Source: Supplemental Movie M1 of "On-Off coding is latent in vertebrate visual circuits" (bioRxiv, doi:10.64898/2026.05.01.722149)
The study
The authors use two-photon imaging in living larval zebrafish, with drugs and mutants, to ask how responses to light increases (On) and decreases (Off) are organised from the retina to the brain.

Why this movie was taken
It compares bipolar cell terminals in the inner plexiform layer of the retina with and without inhibitory input from amacrine cells. Larvae are 7 days old. The terminals carry a synaptic GCaMP calcium sensor (ribeyeA line; which version is not stated), whose fluorescence rises with calcium. Left, control ("Ctrl"); right, after injection into the eye of gabazine, TPMPA and strychnine, which block GABA-A, GABA-C and glycine receptors ("GABA/Glycine block"). The square at the top left of each panel shows the full-field white light stimulus (white or black). Recordings are averaged and play at 3x real time. The grey scale is not explained, and no clock or scale bar is given.

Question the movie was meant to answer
How do bipolar cell terminals respond to light steps, and does blocking inhibition change which terminals respond, when and where?

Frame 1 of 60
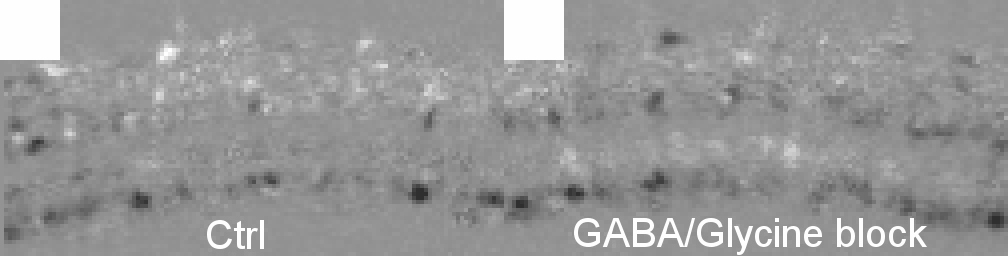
Bipolar cells carry photoreceptor signals into the inner plexiform layer, where their ribbon terminals release glutamate onto ganglion and amacrine cells. Photoreceptors release less glutamate in light. Off bipolar cells, with ionotropic receptors, therefore hyperpolarise, while On cells, with sign-inverting mGluR6 or, in fish, glutamate transporter-linked inputs, depolarise (PMC12585175). Depolarised terminals admit calcium, which the ribbon-targeted sensor reports. Amacrine cells feed GABA and glycine back onto terminals, and in other work this shapes response size, timing and polarity (PMC7619013). The drugs remove that inhibition, so the comparison asks which response properties are intrinsic to the bipolar pathway. Horizontal cell signalling might also be affected, although the same cocktail left cone spectral tuning unchanged in larval zebrafish (PMC7619013).

The stimulus is now light, and terminals are already split by polarity. Mid-grey, called baseline here, appears to be each site's typical level across the whole light-dark cycle, not its resting calcium. In control, many terminals in a broad band along one side of the layer are raised, with some lowered neighbours among them, whereas a thin row along the opposite border is mostly lowered. Under block, the lowered border row persists, a second row of lowered terminals lies deeper, and a weakly raised band separates them. Calcium signals lag the stimulus, so much of this pattern may be left over from preceding darkness, and neither On and Off labels nor drug effects can be assigned yet.

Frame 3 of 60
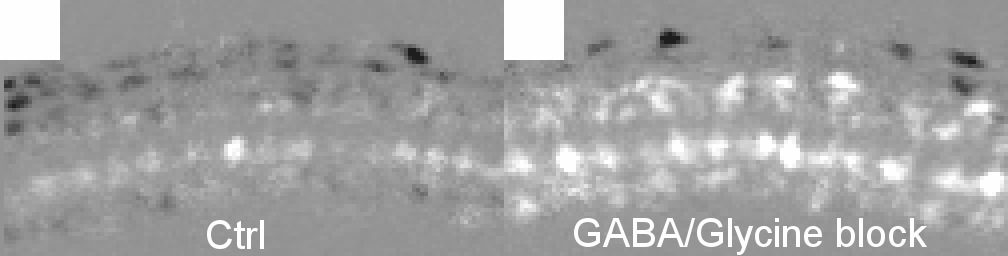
The light step is now driving On terminals up and Off terminals down. The broad band that began raised is losing calcium, so it is Off-rich, while the once-lowered opposite border contains On terminals; the first frame probably caught mainly the tail of a dark-period response.

In control, calcium falls below baseline across many Off-side terminals, as expected when these cells hyperpolarise and their calcium channels close. One middle row rises modestly, the opposite border row only recovers towards baseline, and a faint band between the middle row and the Off side rises slightly.

Under block, the middle row rises first and most strongly. A second band then rises too, about four times as much as its faint control counterpart and extending further into the Off side, and the opposite border follows. Only scattered terminals at the outer Off-side edge fall. On-type responses are thus larger and reach further into the layer, probably because lost amacrine inhibition no longer shunts light-driven depolarisation at the terminals. Altered horizontal cell feedback or resting calcium could contribute, and direct amplitude comparison assumes a shared grey scale.

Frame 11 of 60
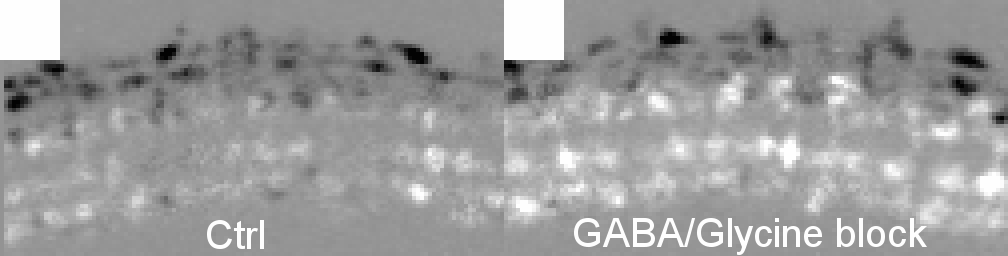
In control, the light response is separating into brief and sustained On components. The middle row, which responded first, loses its early peak in several terminals, including its strongest, while others in the same row hold their calcium. The opposite border row, barely at baseline before, climbs slowly and now holds some of the strongest signals.

Under block, the On bands peak together and have clearly begun to decay by the end. The middle row has lost about a quarter of its peak signal and the opposite border less, while the Off-ward edge of the inner Off-side band has lost about two thirds. Many signals clip at the peak, so the true fall is probably larger. Amacrine feedback may cut the early control responses short, but a decay also runs without it, perhaps through cell-intrinsic adaptation.

Off-side terminals lose calcium in both conditions, nearly reaching their floor in control. Under block, many more outer-edge terminals have now fallen, so the "only scattered" decreases I noted earlier were partly a matter of timing. Off suppression by light therefore survives without GABA and glycine input, consistent with reduced photoreceptor glutamate. Its gradual growth may reflect calcium clearance and sensor decay, while the inner Off-side band still shows increases.

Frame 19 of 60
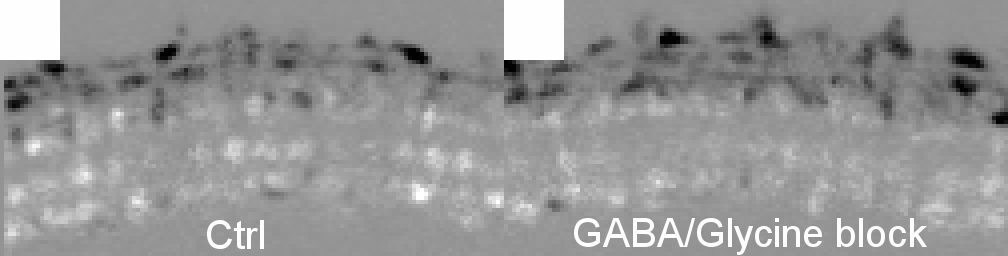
Without GABA and glycine input, On terminals lose most of their large early response even though the light stays on, and the rows do so at different speeds. The middle row falls fastest, then flattens to a weak plateau above baseline. The opposite border loses less than half of its signal here and is still falling, while single sites in the inner Off-side band swing from strongly raised to below baseline. In control, most On terminals keep their calcium and several gain some, so their signals now match or exceed the initially larger blocked ones.

The decay therefore runs without inhibition, and probably reflects calcium channel inactivation or calcium-activated potassium currents after strong depolarisation. Photoreceptor adaptation could contribute, although the uneven timing argues against one shared decline. The decay need not mean that inhibition sustains responses: blocked border terminals remain far above their level in the first frame, so the block may add a large, fading transient to a sustained response. In other work the same drugs made zebrafish bipolar responses larger and more transient (PMC7619013).

Off suppression has plateaued in control but still deepens under block. Inner Off-side sites may have been masked by neighbouring On fluorescence, or may themselves carry a brief On response before suppression.

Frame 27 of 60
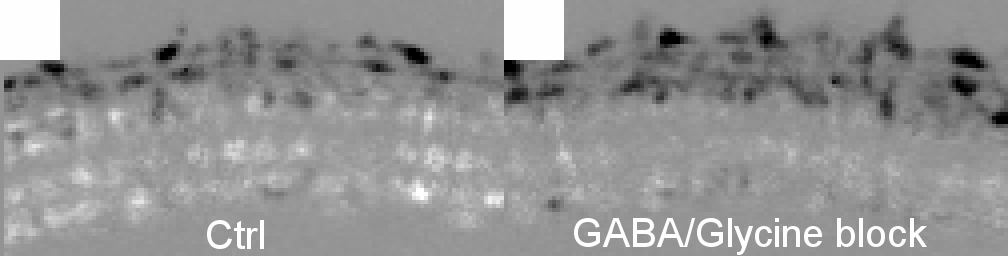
Light still holds most Off terminals low in both conditions, and lower still under block, while the blocked On signals drift back to baseline. Under block, the middle row has little left to lose, the opposite border loses most of its remaining rise, a few sites dip below baseline, and the inner Off-side band keeps falling, exposing a more continuous row of suppressed terminals. Control On terminals hold their calcium as a group, including the strongest one at the opposite border. Baseline is the cycle's typical level, so reaching it does not end the blocked On response: the opposite border is still well above its lowered state in the first frame.

The persistent Off suppression suggests that photoreceptor glutamate stays reduced, which weakens photoreceptor adaptation as an explanation, although Off calcium at its floor could hide partial recovery. The On decay therefore more probably arises in the bipolar cells themselves, exposed when inhibition no longer restrains the initial depolarisation.

At one edge of the control layer, a strongly suppressed Off-side terminal regains most of its lost calcium within about four frames, and an adjacent site climbs above baseline with it, while most other Off neighbours stay low. Both had shown a smaller, temporary rise in the previous interval, so this looks like a local fluctuation or disinhibition rather than steady adaptation.

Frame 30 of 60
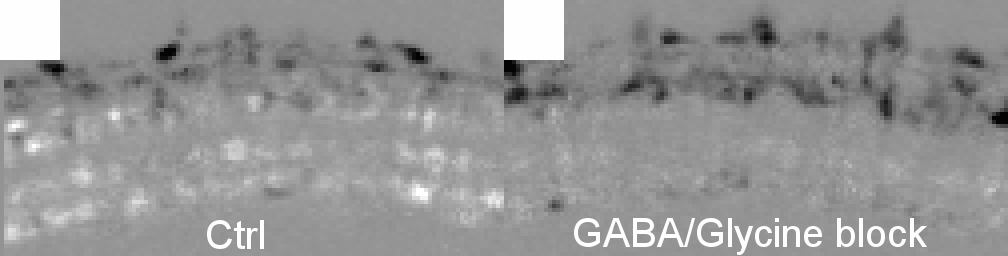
Outer-edge Off terminals deprived of GABA and glycine input suddenly regain calcium after holding low, while the inner Off-side row stays suppressed. Nearly all of this recovery falls in the final frame and occurs at several separated terminals, including two strongly suppressed neighbours near one end of the row. Control Off terminals start to recover in the same frame, but only about half as far relative to their suppression, and control middle-row On terminals dip slightly. Such synchrony across conditions and polarities suggests a shared drive rather than slow, cell-by-cell adaptation, probably renewed photoreceptor glutamate depolarising Off cells and reopening their calcium channels.

The stimulus is still marked as light, so this is probably the first sign of light offset, with the marker about a frame late or averaging blurring the transition. A brief spontaneous event is less likely. The block may speed or strengthen this recovery.

Other control On terminals remain sustained, whereas blocked On bands fade almost to the cycle's baseline. The control site at the Off-side border keeps climbing, consistent with a slower, cell-specific process.

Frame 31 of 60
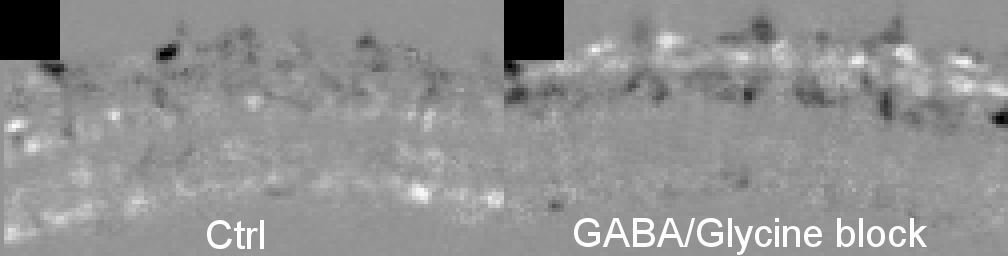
Light has gone off, and Off terminals freed from GABA and glycine inhibition respond almost at once. Renewed photoreceptor glutamate probably depolarises these bipolar cells and opens their calcium channels. Under block, a near-continuous outer Off-side row jumps well above baseline, including several terminals suppressed one frame earlier, so the recovery I noted last time was probably the leading edge of this offset response. The inner Off row and a few outermost terminals stay low, suggesting slower Off types.

Control Off terminals mostly just lose their suppression, some returning to near baseline while the darkest stay low. Amacrine inhibition therefore probably restrains the fast Off response in strength or speed.

Control On terminals also split by depth: the middle row drops sharply, whereas the opposite border row holds much of its calcium. The same rows were fast and slow at light onset. Because they share a sensor, its decay alone is unlikely to explain the difference. Blocked On bands, already near baseline, barely change.

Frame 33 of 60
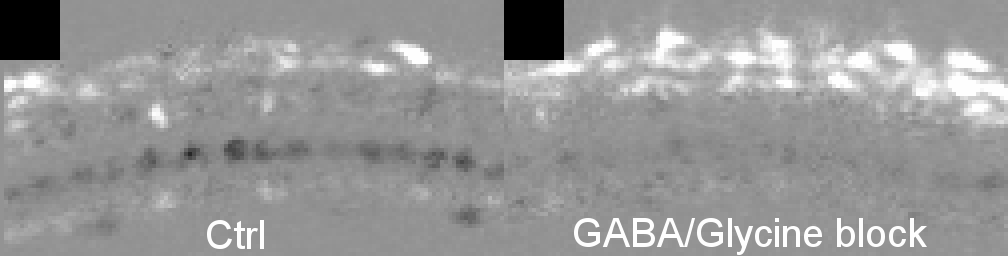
Darkness now drives Off terminals up in both conditions, but far more of them when GABA and glycine inhibition is gone. Under block, the outer row climbs so far that many signals clip, and most inner-row sites that were suppressed two frames earlier are now well above baseline. In control, only scattered Off terminals rise strongly, while the most suppressed outer terminal merely recovers, so amacrine inhibition probably limits both the size of the Off response and the number of terminals recruited.

Many of these blocked inner Off-side sites also rose strongly just after light onset. They therefore respond to both light steps, which almost no control site does. Removing inhibition seems to uncover mixed On-Off terminals, as reported in the zebrafish Off layer with the same drugs (PMC7619013), although overlapping fluorescence from On and Off neighbours could contribute.

Control On terminals in the middle row fall below baseline together, and the drop deepens, while the opposite border fades more slowly, mostly staying near or above baseline. Blocked On bands dip only faintly. Off-driven amacrine cells may therefore help suppress middle-row On terminals (crossover inhibition). Alternatively, blocked terminals had already lost much of their light response and had less calcium to shed; a slower drop could still follow.

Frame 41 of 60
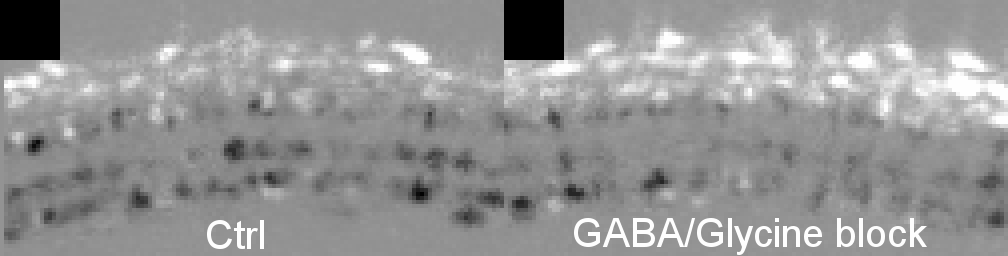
Slow On terminals are now losing calcium in the dark, probably because renewed photoreceptor glutamate holds these cells hyperpolarised. In control, opposite-border terminals that were near or above baseline mostly fall below it and several keep deepening, while the middle row, which fell first, passes its trough and starts to recover.

Under block, opposite-border terminals also dip and deepen, so the slower drop I left open did follow. Suppression of these On terminals by darkness therefore does not require GABA or glycine, and crossover inhibition now seems at most a contributor, mainly for the middle row, whose dip is still shallower under block. A sparse row beside the Off band darkens in both conditions, suggesting On terminals there too.

More inner Off terminals gain calcium in control, supporting slow Off types. Under block the Off band peaks early in this interval, remains stronger than in control and reaches deeper at one end, but it has begun to sag, most in the inner sites that also responded to light. Calcium channel inactivation or adaptation may be responsible.

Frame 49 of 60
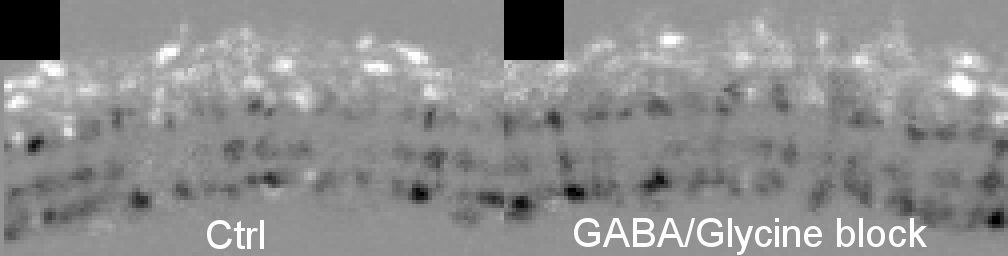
Without GABA and glycine input, Off terminals lose much of their large dark response, as On terminals lost much of theirs in light. Under block, the sag becomes a band-wide calcium decline that continues at a nearly steady rate, leaving a weak haze and a few strong terminals, while control Off terminals as a group hold. Yet blocked Off calcium is still far above its late-light level, by at least as much as in control. The block thus seems to add a large transient, so the decline alone does not show that inhibition is needed to sustain signalling. On terminals stay suppressed or deepen under block, suggesting photoreceptor glutamate remains high. The Off decay therefore probably arises in the bipolar cells, perhaps through calcium channel inactivation, calcium-activated potassium currents or glutamate receptor desensitisation.

Beside the fading Off band, blocked On terminals emerge as a nearly continuous suppressed row, perhaps partly unmasked as overlapping Off fluorescence disappears. The blocked middle row deepens slowly while the control one recovers, until the two are about equally low. This removes the difference I attributed to crossover inhibition; inhibition may mainly speed that drop. Opposite-border suppression persists in both conditions.

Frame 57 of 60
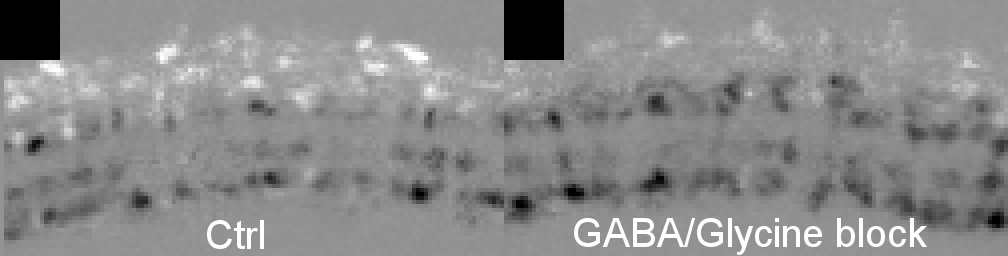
The last strong Off terminals released from GABA and glycine input now lose their dark response too, while control Off terminals hold most of theirs. Under block, two bright neighbours near one end fall steeply, then settle at a weak residue. The strongest remaining outer terminal holds its calcium longer and drops only in the second half of this interval. Such staggered fading, though clipping may hide earlier starts, favours an intrinsic process at each terminal, such as calcium channel inactivation, over a shared loss of photoreceptor drive, and persistent On suppression also argues against such a loss.

As Off calcium fades, the blocked suppressed row becomes darker and thicker, reaching into the inner Off-side band. The side nearest the middle row rose only in light, so it is probably made of On terminals. Many sites nearer the Off band rose briefly after both light steps and are now returning to about their late-light level, as expected of transient On-Off responses rather than sustained On signals or an Off undershoot.

Control middle-row On terminals recover slightly, and opposite-border suppression persists in both conditions. The block thus preserves the polarity of the main rows, mixes it at the inner Off edge, and makes Off responses larger and more transient.

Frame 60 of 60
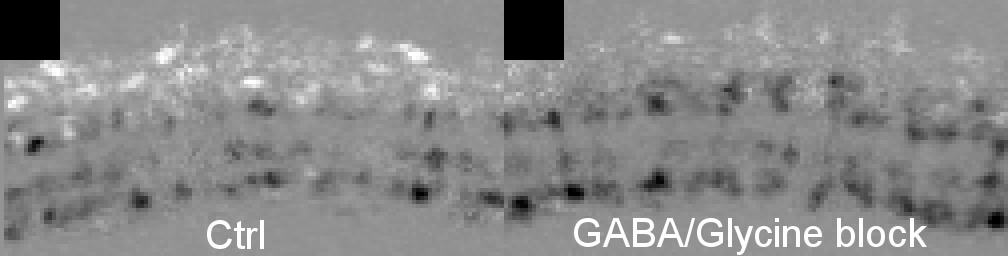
Bipolar terminals have nearly settled into their late dark state in both conditions. Control Off terminals still hold raised calcium. Without GABA and glycine input, the last Off-side residue thins a little more, while both main rows of suppressed On terminals persist. Control middle-row On terminals no longer clearly recover, and a few sites look slightly lower, though the change is close to flicker.

This pattern resembles the first frame, with sustained Off signals in control and two suppressed rows under block, which supports reading that frame as mainly the tail of a previous dark period, with the blocked middle row already starting to rise.

Over the full light-dark cycle, On and Off polarity of the main rows survives the block, so it probably comes from photoreceptor input and bipolar receptors, but the inner Off edge becomes mixed. Late-light and late-dark levels differ by similar amounts in both conditions in most rows, so the faint late signals under block are not lost sustained responses. Inhibition, mainly from amacrine cells, seems to remove a large early transient, limit spread and keep On and Off signals apart. Altered horizontal cell feedback is less likely, since the same drugs left cone spectral tuning unchanged (PMC7619013), and these averages do not show variation between trials or fish.

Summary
Bipolar terminals convert opposite responses to photoreceptor glutamate into layered calcium signals, which amacrine inhibition probably reshapes. Without a clock, frames give the timing: light is marked in frames 1–30, dark in 31–60, and the offset response begins in frame 30.

Mid-grey is close to each site's typical level over the cycle, not rest. Frame 1 shows mainly the tail of a previous dark response. In early light (frames 3–11), control Off terminals lose calcium, middle-row On terminals rise quickly and opposite-border On terminals climb slowly. With GABA and glycine receptors blocked, On rises are much larger and extend into an inner Off-side band, but have lost much of their height by frames 19–27, while control On signals persist.

At light offset (frames 30–33), blocked Off terminals rise almost at once, joined by inner Off-side sites that had also risen in light, while many control ones mainly lose their suppression. By frame 41, Off calcium is high in both conditions and On terminals are suppressed. From frame 49 to 60, blocked Off signals fade towards mid-grey, while control Off terminals stay raised and On suppression persists in both.

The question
Terminals respond to light steps with opposite polarity in different sublayers, and the main rows keep their polarity without inhibition (frames 19, 41, 60). Blocking inhibition changes strength, spread and timing: On rises are larger and deeper-reaching (frame 3), Off responses start faster and recruit more terminals (frames 31–33), and both become transient. It also changes polarity locally: many inner Off-side sites respond to both steps (frames 3–11 and 33–41), almost none in control. The late-light to late-dark difference stays similar in most rows, so the block mainly adds a large early transient.

The movie answers the descriptive question fairly clearly, but the question of mechanism only partly. Averages hide variability, peaks clip, the grey scale may differ between panels, and matched terminals are not shown. Three drugs given together cannot separate GABA-A, GABA-C and glycine effects. Horizontal cell effects are less likely, since the same cocktail left cone spectral tuning unchanged (PMC7619013).

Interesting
1. Inhibition seems to remove an early overshoot rather than sustain the response. Peaks under block are roughly 1.4 to 5 times control but decay within about ten to twenty frames, leaving a step as large as control's in most rows. Larger, more transient responses match earlier work (PMC7619013); GABAergic crossover has also been proposed to create sustained Off channels (PMC4848346), which this movie neither requires nor excludes. I am fairly confident of the added transient if the scale is shared, but unsure why it decays. Recording terminal calcium currents and voltage, and imaging glutamate release, with each receptor blocked separately would test this.

2. Inner Off-side sites become On-Off under block, rising after both light steps and returning to similar late levels (frames 3–19 and 33–60). Inhibition may normally hide an On input there, as reported for the zebrafish Off layer (PMC7619013). A neighbouring band, closer to the middle row, is plain On in both conditions and merely weaker in control. I am moderately confident, since fluorescence overlaps. Sparse labelling and single-terminal recordings before and after the drugs would help.

3. In control, middle-row On terminals are fast and opposite-border ones slow, at both onset and offset (frames 3–11, 31–41). These may be distinct bipolar types or cone inputs, with crossover inhibition speeding the middle-row drop; under block that row falls slowly but ends as low. The kinetic split is fairly secure; its cause is not. In Supplemental Movie M2, On rows remain under mGluR block but are nearly absent in eaat5b mutants, so transporter-linked input probably matters for them. Type-specific lines, voltage imaging, coloured light steps and glycine-only block would help.

